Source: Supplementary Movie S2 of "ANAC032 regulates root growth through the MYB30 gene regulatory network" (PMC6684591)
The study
The authors chose ANAC032 from an earlier dataset of genes related to reactive oxygen species in Arabidopsis root tips, and ask where it is expressed and what it does in root growth.

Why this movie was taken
It redraws the confocal time-lapse of Supplementary Movie S1 as 3D surface plots of GFP intensity (ImageJ). The plants are 5-day-old pANAC032::ANAC032-GFP seedlings in Col-0 (ANAC032 protein fused to GFP, under its own promoter). Left: MS agarose medium (control). Right: medium with 500 µM H2O2. x is the width of the image, y the distance from the top of the image (both in µm), z the GFP intensity. Colour also codes intensity (bar 0 to 255: red lowest, then yellow, green, cyan, blue, magenta). The plots show intensity only, not root outlines; root zones are not marked. The printed clock runs from 00:00 to 20:00 (hours); the legend gives one image every 20 min, which fits 61 frames (the methods say 30 min).

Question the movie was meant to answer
Where along the imaged root is the ANAC032-GFP signal, how does it vary over time, and does it differ between control and H2O2 medium?

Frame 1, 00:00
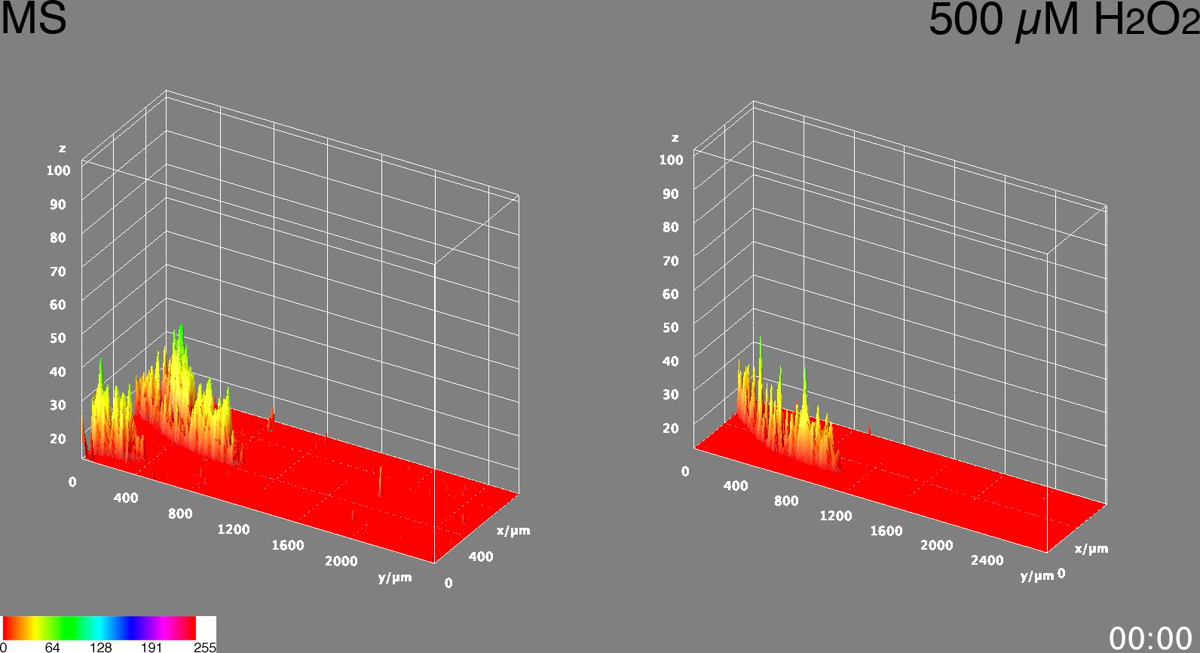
The system is the growing Arabidopsis root. Stem cells at the tip feed a meristem where cells divide, and its daughters then elongate and mature farther up, so a cell's distance from the tip roughly reflects its developmental age. Reactive oxygen species help set the switch from division to elongation, and H2O2 can act as a signal that changes transcription. ANAC032 is a NAC-family transcription factor that other work places early in the H2O2 response, mainly in the transition zone rather than the apical meristem [PMC8110921]. Because the GFP is fused to the protein and driven by its own promoter, nuclear signal reports how much ANAC032 is present, the balance of synthesis and breakdown. The experiment asks whether added H2O2 shifts that balance, and in which part of the root.

At the start, cells on both media already give patchy, modest signal with peaks near 40 to 50, in the first 1,000 µm or so of y. The rest is medium ahead of the tips, where isolated spikes are particles. The source confocal movie (S1) shows three control roots, two of them overlapping here, and one treated root. The treated root already has about 16 bright nuclei, roughly 350 to 750 µm behind its tip, against about six dim ones in the controls. The comparison therefore begins unequal, through early exposure, root-to-root variation or focal depth, and total signal is not comparable.

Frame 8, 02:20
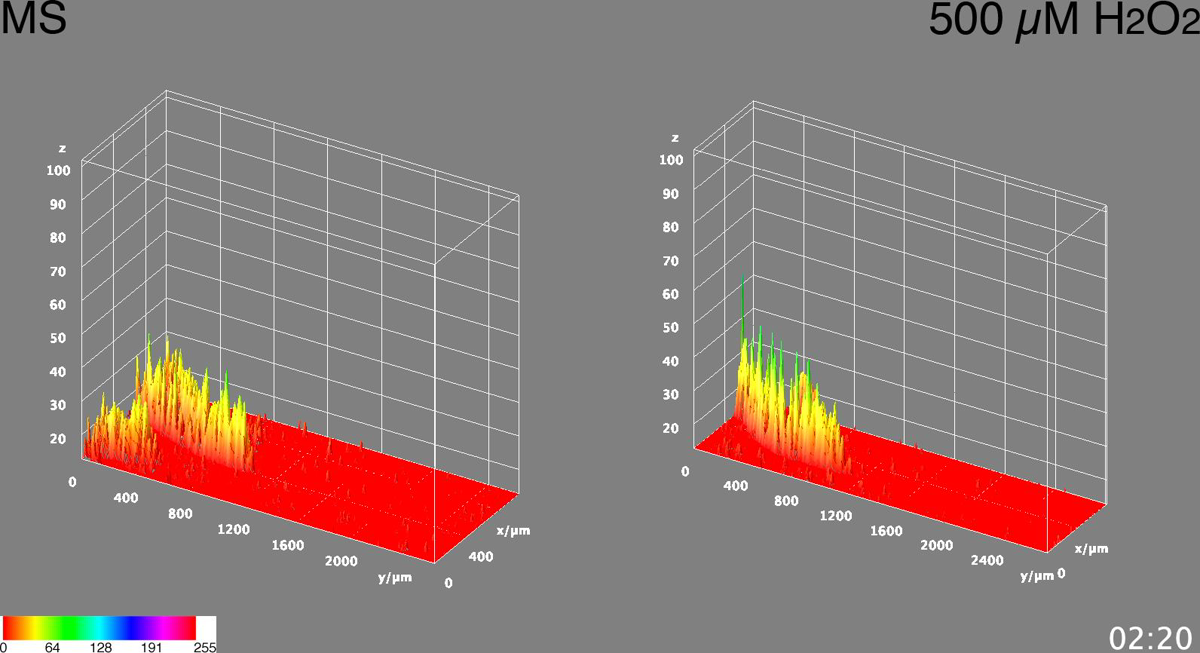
Cells of the treated root are raising ANAC032 in their nuclei, while control cells are not. On H2O2 the signal fills in along the root, and in the source movie bright nuclei rise from about 16 to 24 and become brighter, mostly 400 to 750 µm behind the tip. That stretch spans cells leaving the meristem, elongating and beginning to mature, so it is not confined to the oldest cells. The tallest spike, at the low-y limit, comes from the border of the imaged root and is less reliable than the broad rise. In the controls the tallest peaks sink slightly and nuclei stay few and dim.

A lag of an hour or so would leave time for transcription, translation and GFP maturation, so H2O2 may be activating the promoter. Slower breakdown of the fusion protein would look the same, and a change in focal depth cannot be excluded with one root. The tip of a second treated root is only now entering the field, too little of it to act as a replicate.

All roots grow toward larger y, by about 70 µm on H2O2 and 100 µm or more in the controls. The difference is too small to show slowed growth.

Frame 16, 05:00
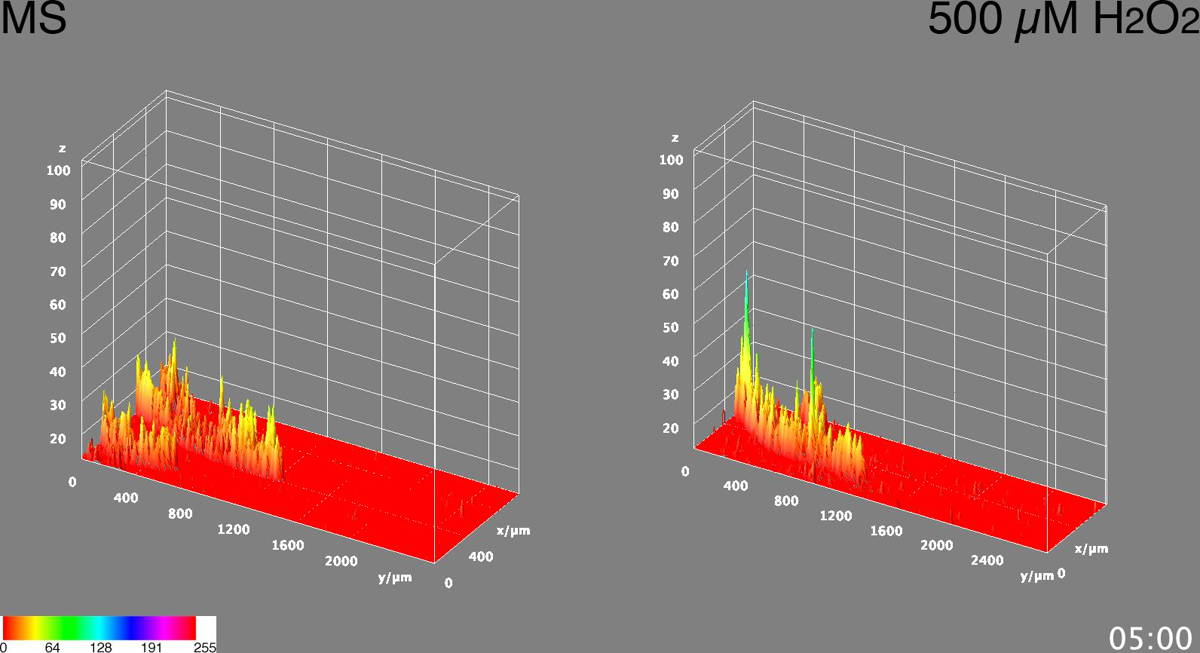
The nuclear ANAC032 response of the treated root is already fading in its older part, while nearer the tip it continues. In the source movie bright nuclei fall from about 24 to 15 and dim by a third. The remaining bright ones include a group some 450 to 500 µm behind the leading edge, which produces the second, lower rise here and its tall spike at 05:00.

The persistent low-y peak, now near 60, has a different origin. It lies over an elongated strand of wall signal inside the oldest imaged part of the root, not over nuclei, and the same strand carries strong wall stain. It brightens gradually from 00:00 to about 04:20. Maturing xylem or another autofluorescent wall is the probable source, as lignin can fluoresce in this range [PMC7288016]. It should not be read as ANAC032 accumulation, although some GFP there cannot be excluded.

A second treated root is now in view with only a faint, diffuse apex and no bright nuclei. In the controls, signal thins between the older part and the advancing tips, and nuclei remain few.

Tips advance about 175 µm in both treated roots and 150 to 330 µm in the controls. The ranges overlap, so slowing on H2O2 is not established.

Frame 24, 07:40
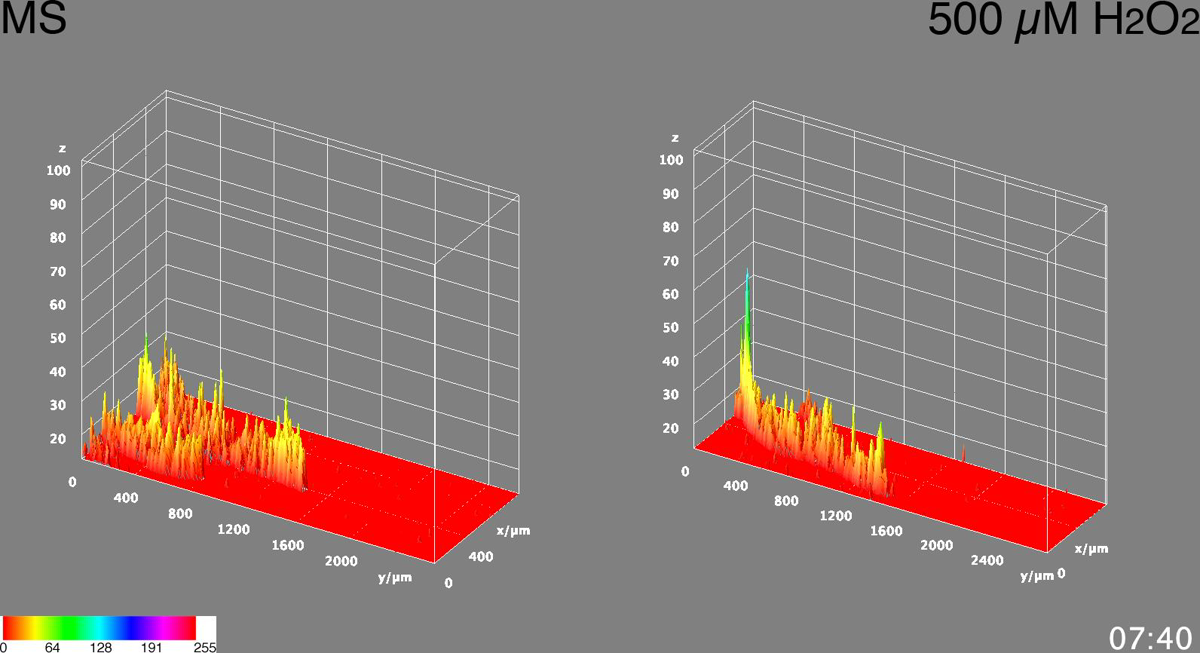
The treated root's early ANAC032 response has largely ended. Bright nuclei fall to about seven to nine in the source movie, at roughly half their earlier brightness, and the older part of the root becomes nearly free of them. The second rise, made by nuclei entering elongation, lasts through 06:40 and then drops. Protein loss, dilution as cells enlarge, or nuclei leaving the focal plane would all look alike.

The low-y peak, mostly 55 to 65, comes from the wall strand and has reached a plateau. It stays in place because that tissue has stopped elongating. Its constancy says nothing about a balance between ANAC032 synthesis and breakdown. The second treated root still shows a diffuse apex without bright nuclei, so the early response was not shared by every treated root part in view.

Controls keep low peaks, near 40 at most, but in the source movie nuclei are starting to appear in older epidermis and young root hairs, about 10 to 15 in all.

Tips advance about 220 to 230 µm in the treated roots, and 195 µm to 320 µm in the controls. H2O2 does not visibly slow every root here, and the new peaks near the treated tip are too recent to interpret.

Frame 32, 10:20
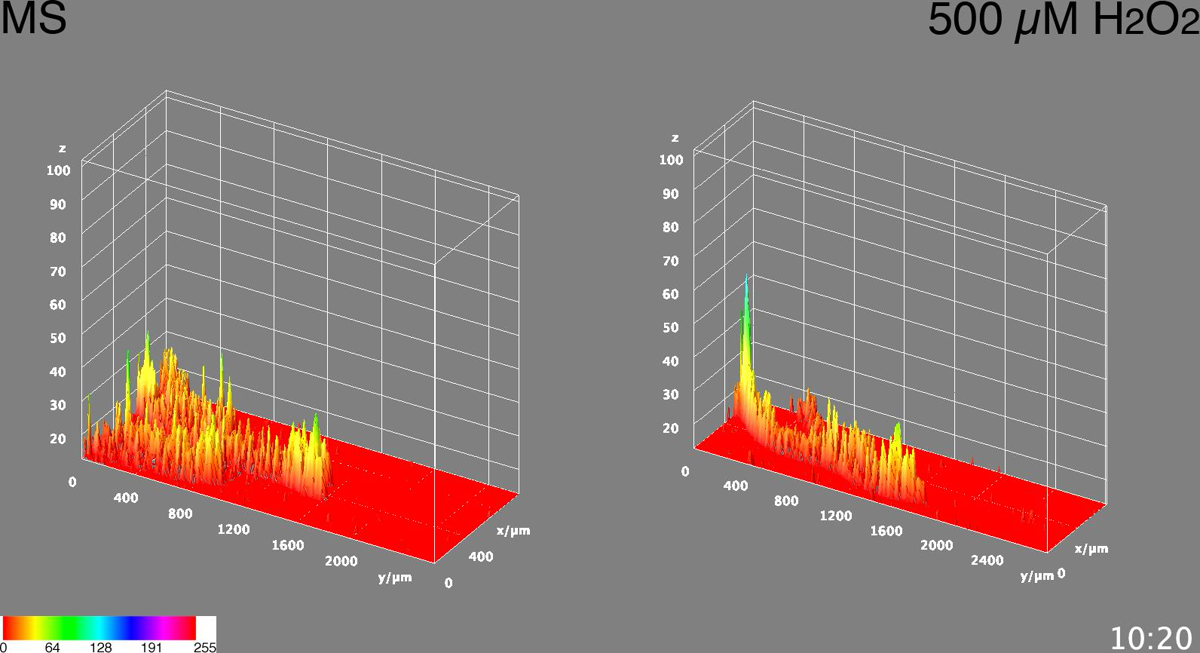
Two kinds of signal now dominate, and neither is strong nuclear ANAC032: a diffuse glow that travels with each growing apex, and the fixed wall strand in the oldest treated root. In the longer control roots, a patch about 200 µm long stays just behind the leading edge. It sits over the meristem, where the source movie shows mostly diffuse signal. It could be basal ANAC032 at low level, autofluorescence of dense young cells, or both. Signal is lower just behind it, where cells are expanding.

On H2O2 the peaks near the tip recur from 08:40 and stay at control height. Behind them, the main treated root has only about 9 to 15 dim nuclei. The wall strand keeps the low-y peak near 55 to 65.

Control nuclei become more numerous, about 25 to 30 over all roots, including cells of young root hairs and a shorter root. Untreated cells can therefore raise nuclear ANAC032 as they mature. The control spike at 10:00 does not last.

Treated tips advance about 235 to 290 µm and the longer control tips about 170 and 250 µm, so growth shows no slowing.

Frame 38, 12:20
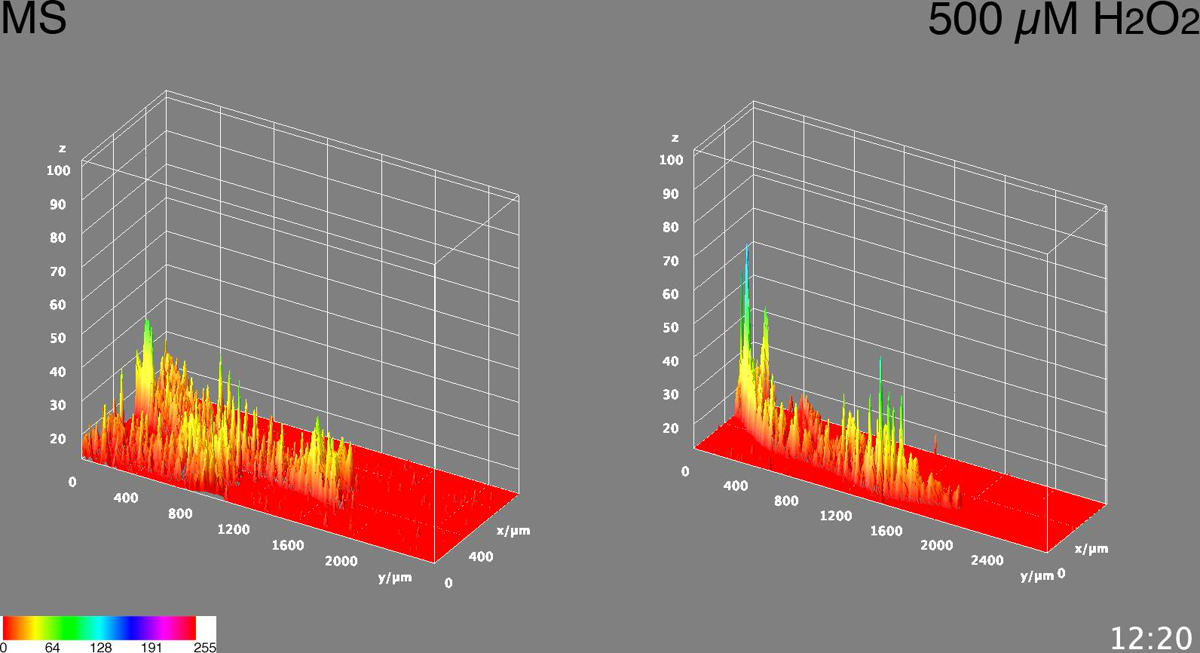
A second group of strongly labelled nuclei appears in the main treated root. Between 11:00 and 12:00 they rise from about 12 to 31 and double in brightness, mostly 400 to 900 µm behind the tip. This covers elongating cells and cells beginning to mature. The rise persists to 12:20, and its tallest spike approaches the fixed low-y peak. The group drifts only slightly as the tip advances, so many of its cells have nearly finished elongating.

This may be renewed ANAC032 accumulation at the transition to maturation. However, the root apex becomes blurred and fainter at the same time, so the root is probably bending out of the focal plane and a different cell layer may have come into focus. The loss of the tip patch is best explained that way.

The extra peak near the top of the imaged field at 12:20 is not older tissue joining the response. It is the apex of a third treated root entering the field. The tallest low-y peak remains the wall strand.

Control nuclei also increase, to about 40 over all roots. The treated tip advances about 250 µm and the longer control tips about 140 to 165 µm, so growth shows no slowing.

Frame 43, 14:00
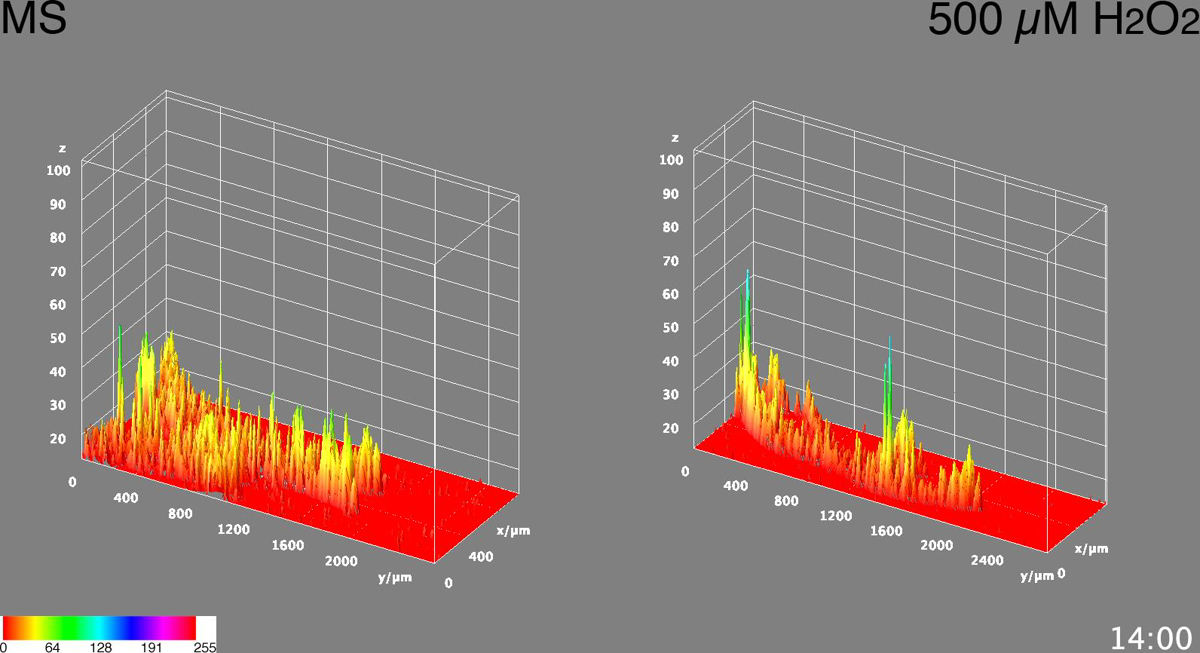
Nuclei in the maturing stretch of the main treated root keep their raised ANAC032. The group has lasted almost three hours and stays bright, although countable nuclei fall from about 31 to 18. Single spikes rise and dip, but the cluster persists. It drifts little while the tip advances about 130 µm, so it falls farther behind, as expected of cells that have nearly stopped elongating. Persistence rules out brief flicker, but not a lasting change of focal layer.

The tip patch re-forms from about 13:20 as the apex comes back into focus, so its disappearance was probably not loss of ANAC032. The wall strand keeps the low-y peak. The extra peak beside it loses height as the third root grows farther into the field, so neither is sustained accumulation in old cells of the main root.

In the control plot, low peaks now extend farther back from the advancing tips. The source movie shows why: nuclei have become visible in root hairs, epidermis and the stretch behind each meristem. A shorter control root has nuclei nearly as bright as those on H2O2. Higher ANAC032 is therefore not unique to treatment. The treated root still shows no clear slowing.

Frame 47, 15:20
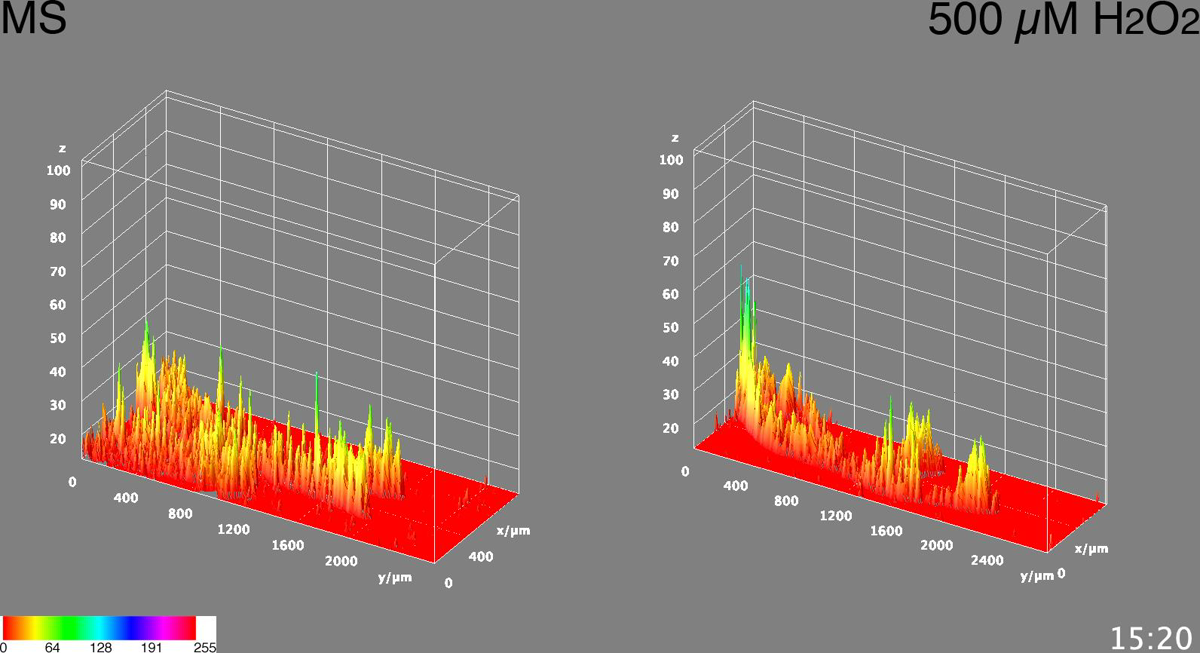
On H2O2, signal behind the leading tip resolves into a fixed group of nuclei in the longest root and the moving apex of the second root. The fixed group keeps its place, and its tallest spike falls in the last two time points. In the source movie these nuclei remain countable but are about 15 to 20% dimmer than at 14:00, so ANAC032 there may be starting to decline.

The broad cluster now standing apart across the image width is the apex and young tissue of the second treated root. That root has turned sideways, so its advance along y understates its growth. Its signal is diffuse, with only a few dim nuclei farther back. The second root has therefore not shown the strong nuclear response of the first, despite sharing its medium.

The longest treated root's apex becomes more compact and slightly brighter as it comes back into focus, much like the control apices. The low-y peak remains the wall strand, with signal from the third root's tip added beside it.

Control nuclei stay numerous in maturing tissue and root hairs. The treated tip advances about 110 µm and the longer control tips about 90 and 130 µm, so growth again shows no clear slowing.

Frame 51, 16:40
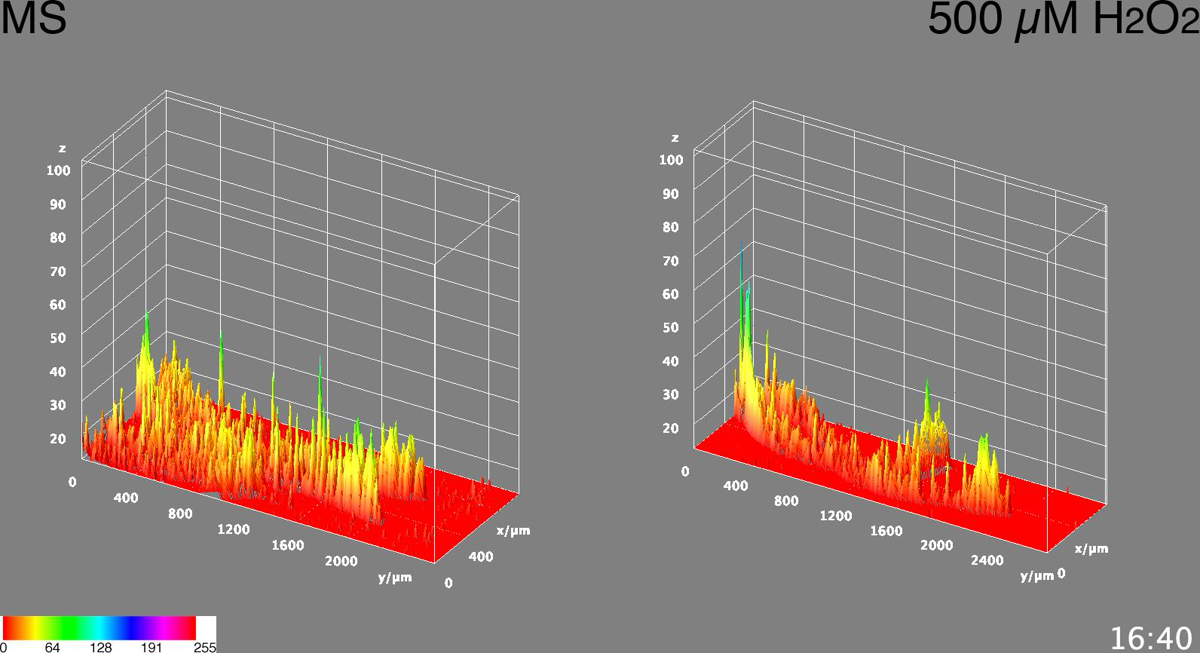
The second group of labelled nuclei in the longest treated root is losing its ANAC032. Its tall spike is gone from 15:40 and only low peaks remain. In the source movie its nuclei fall to roughly a dozen and dim by about a quarter over this interval. The accumulation was probably transient as cells matured, through reduced synthesis and breakdown, although those nuclei may also have left the focal plane.

The older part of this root does not keep a high ANAC032 pool. Its low-y peak is the unchanged wall strand, and the narrow spikes above it at 16:00 and 16:40 lie at the border of the imaged tissue.

The tallest peak outside that region now travels with the apex of the second treated root. Both treated roots thus carry a mostly diffuse distal signal like the controls, whose identity as ANAC032 is uncertain where nuclei are not resolved. The second root has begun to show a few dim nuclei behind its apex.

Control nuclei continue to increase, mainly in cells several hundred µm behind the tips. Tips advance about 90 µm in the longest treated root and 100 to 140 µm in the longer controls, too little to establish slowing.

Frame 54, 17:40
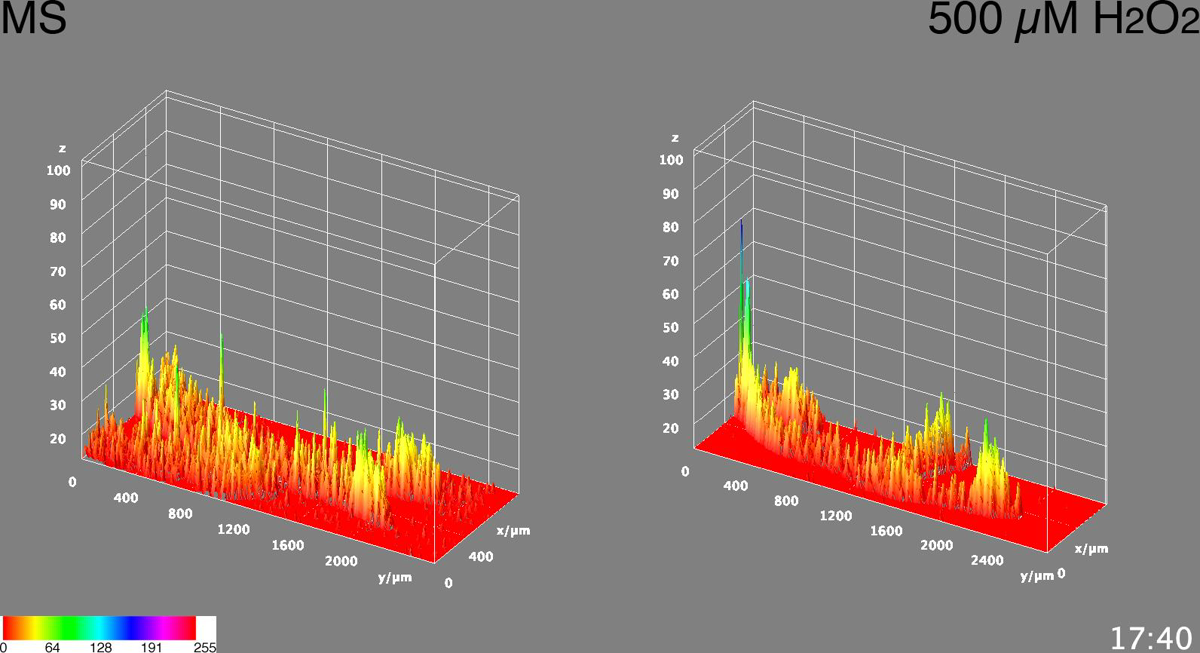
A new group of labelled nuclei is emerging close behind the apex of the longest treated root. In the source movie they appear around 17:40 about 270 to 420 µm behind the tip, where meristem cells begin to elongate, and neat files of small nuclei become visible in the meristem beside them. This gives the compact tip patch in the plot. It may be a fresh rise of ANAC032 as cells leave the meristem, or the apex coming into sharper focus, since its diffuse signal also strengthens.

The older group of nuclei stays faint for a second hour, which supports its loss as more than flicker. The low-y peak near 55 to 60 remains the wall strand, and the taller spike at 17:40, absent at 17:00 and 17:20, lies at the border of the imaged tissue.

The second treated root's apex advances but is reaching the side of the field.

The control low-y peak near 45 also lies over a wall strand in the oldest control root. It is not evidence that ANAC032 rises with cell age. Control nuclei are abundant and comparably bright at this time. Tips advance about 80 µm on H2O2 and 85 to 110 µm in the longer controls, again without clear slowing.

